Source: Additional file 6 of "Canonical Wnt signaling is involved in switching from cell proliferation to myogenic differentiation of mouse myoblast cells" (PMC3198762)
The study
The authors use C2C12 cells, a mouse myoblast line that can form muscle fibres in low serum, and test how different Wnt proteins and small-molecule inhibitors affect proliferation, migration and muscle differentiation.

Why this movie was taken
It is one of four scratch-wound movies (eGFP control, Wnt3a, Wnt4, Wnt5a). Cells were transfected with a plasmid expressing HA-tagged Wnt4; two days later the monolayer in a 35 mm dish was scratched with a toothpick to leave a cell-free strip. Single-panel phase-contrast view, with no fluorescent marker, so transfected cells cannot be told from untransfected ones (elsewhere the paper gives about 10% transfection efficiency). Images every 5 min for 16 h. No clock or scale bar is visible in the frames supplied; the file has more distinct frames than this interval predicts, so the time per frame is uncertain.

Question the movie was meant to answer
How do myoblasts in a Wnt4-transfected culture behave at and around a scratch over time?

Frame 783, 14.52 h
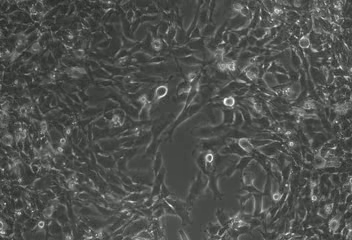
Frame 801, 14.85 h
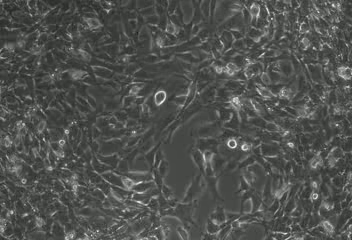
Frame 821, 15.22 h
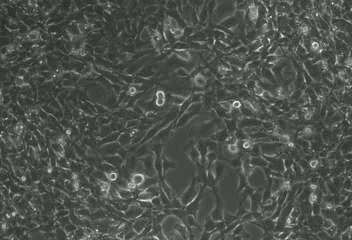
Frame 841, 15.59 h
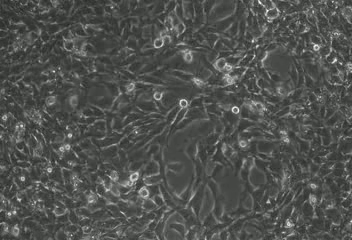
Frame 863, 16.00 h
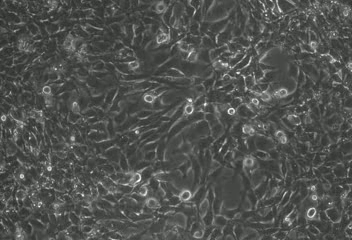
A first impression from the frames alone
A new cell-free hole seems to open inside the joined sheet late in healing, beside a granular cell remnant. Seen: cells curve in concentric arcs around this spot at 14.85-15.22 h. By 15.54 h they surround a smooth, featureless clearing with a sharp refractile rim, which persists to 16.00 h. A granular body lies at its lower rim from about 14.5 h to 15.6 h. My notes missed this hole. The earlier pocket behind the lower wedge also widened beside a granular, probably dying cell (11.4-12.2 h). Inference: a tense layer of loosely attached, aligned myoblasts may tear or dewet where a cell dies, or at a point where alignments conflict, while the front pulls neighbours away. Known: epithelia usually seal the site of a dying cell by extrusion, and myoblast layers behave as nematic layers with alignment defects. An alternative is one extremely thin, spread cell, since a pale polygon with a smooth outline occupied this area at 13.25-14.6 h.

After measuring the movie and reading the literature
A small clearing snaps open in myoblast sheet
In one place in one movie, a thin covering inside a closing sheet of muscle precursor cells pulled away between two consecutive images and left a smooth, probably bare patch; its cause is untested, and slower temporary clearings also occur in the control and Wnt3a movies.

What this movie cannot test comes first: there is no label for membranes, death or tension, so the cause of the opening remains inference. What can be seen is one event, followed image by image in one of four movies.

As a scratch closes, a myoblast layer has to stay continuous while its cells crawl, divide and pull on one another. Late in the Wnt4 movie a smooth clearing opens inside the healed sheet, far from the remaining wound. The first reader was right that it appears. The stills missed how: at frames 819-821 arcs and a faint ring, perhaps a thin spread cell, still cover the place; at 823, one image later, most of that cover is gone and a bright left margin has appeared. The rest withdraws by 831. The local change is about four times the frame average, so it is not a splice. The interior then becomes as smooth as the open wound. Its smoothest pixels were already wound-like in brightness beforehand, so bare floor rests on texture and on a fall in patch brightness. A very thin film is not excluded. Two area measures disagree on whether the hole is closing by the end.

The proposed causes are not established. A granular body was nearby long before and lies about 37 pixels from the first opening. Cells wrap around the spot most strongly at frame 807, but alignment just before opening is unremarkable and no stable defect is found. Flow diverges during the opening, which is partly the opening itself, and not clearly before it.

The site had a history: a pocket opened just below it around frames 703-715 as a cell rounded up, then shrank, and a pale polygon sat there at 739-765. Four other clearings viewed, one in Wnt4, one in control and two in Wnt3a, all had a rounded, dividing or granular cell nearby. No random sites were compared, so this is a lead, not an association. None was shown to snap open; one Wnt3a candidate is unresolved. No candidate was detected in Wnt5a. The search for abrupt openings missed the known event, so their frequency is unknown.

The source paper reports migration, and its scratch figure ends at 9 h. Spontaneous holes are known in MDCK layers and modelled as defect-driven. Retraction of a thin covering cell at a weakly covered spot is the most economical account: one modest new case of a known kind, not tied to Wnt4.

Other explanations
1. Tear nucleated by a dying granular cell: about 0.1. For: a granular body lies at the lower rim; 4 of 4 other clearings viewed (Wnt4 1, control 1, Wnt3a 2) also had a rounded, dividing or granular cell nearby, but no random-site comparison was made and such cells are common. Against: opening starts about 37 px away and the body was there about 3 h earlier (16 h scale); death is not shown. 2. Tear at an alignment defect or under diverging flow: about 0.1. For: tangential alignment 98th percentile at frame 807. Against: 64-76th percentile just before opening; winding number flips between -1 and +0.5 with radius, smoothing and frame. Weak test at this resolution, not a disproof. 3. One extremely thin cell covers the clearing throughout: about 0.12. For: pale polygon earlier, brightness already wound-like before opening, compression. Against: visible cover disappears, centre-patch brightness drops, and texture reaches the wound level. 4. Codec artefact or splice: below 0.03; ordinary frame-wide change, and persistence over 14 images and several I-frame cycles.

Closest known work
Nearest: PMC13469578 (passages opened), a simulation of spontaneous hole formation in monolayers, citing MDCK experiments in which holes form on soft, not stiff, substrates after alignment defects; holes may heal. Same: an opening inside a connected sheet. Differs: epithelial, low friction, defect-driven. What is left as new is only 1 unreported example in C2C12 cells behind a closing scratch, without a defect shown. PMC10019763 (passages opened): C2C12 as a contractile active nematic; second layers form at stationary +1/2 defects; the passages read concern layering, not opening. PMC4799373 (passages opened): fibroblasts closing surgically cut gaps; closure, not opening. PMC9106588 and PMC4696517 (abstracts only): mitotic rounding dismantles adhesions and makes space.

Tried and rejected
Splice or repeated frame: rejected. Defect at the opening: winding unstable, so not shown. Diverging flow before opening: not shown. Granular body as point of origin: separated in space and present earlier. Wnt4-specific clearing: contradicted by temporary clearings in control and Wnt3a. Automated search for abrupt smoothing: failed its positive control, not listing the 821-823 event in its top ten, and mostly picked wound edges and rounded cells; it gives no event rate. Detector counts (Wnt4 8, control 5, Wnt5a 0, Wnt3a 12) include thin cells and trapped wound remnants, vary with illumination, and are not compared between conditions.

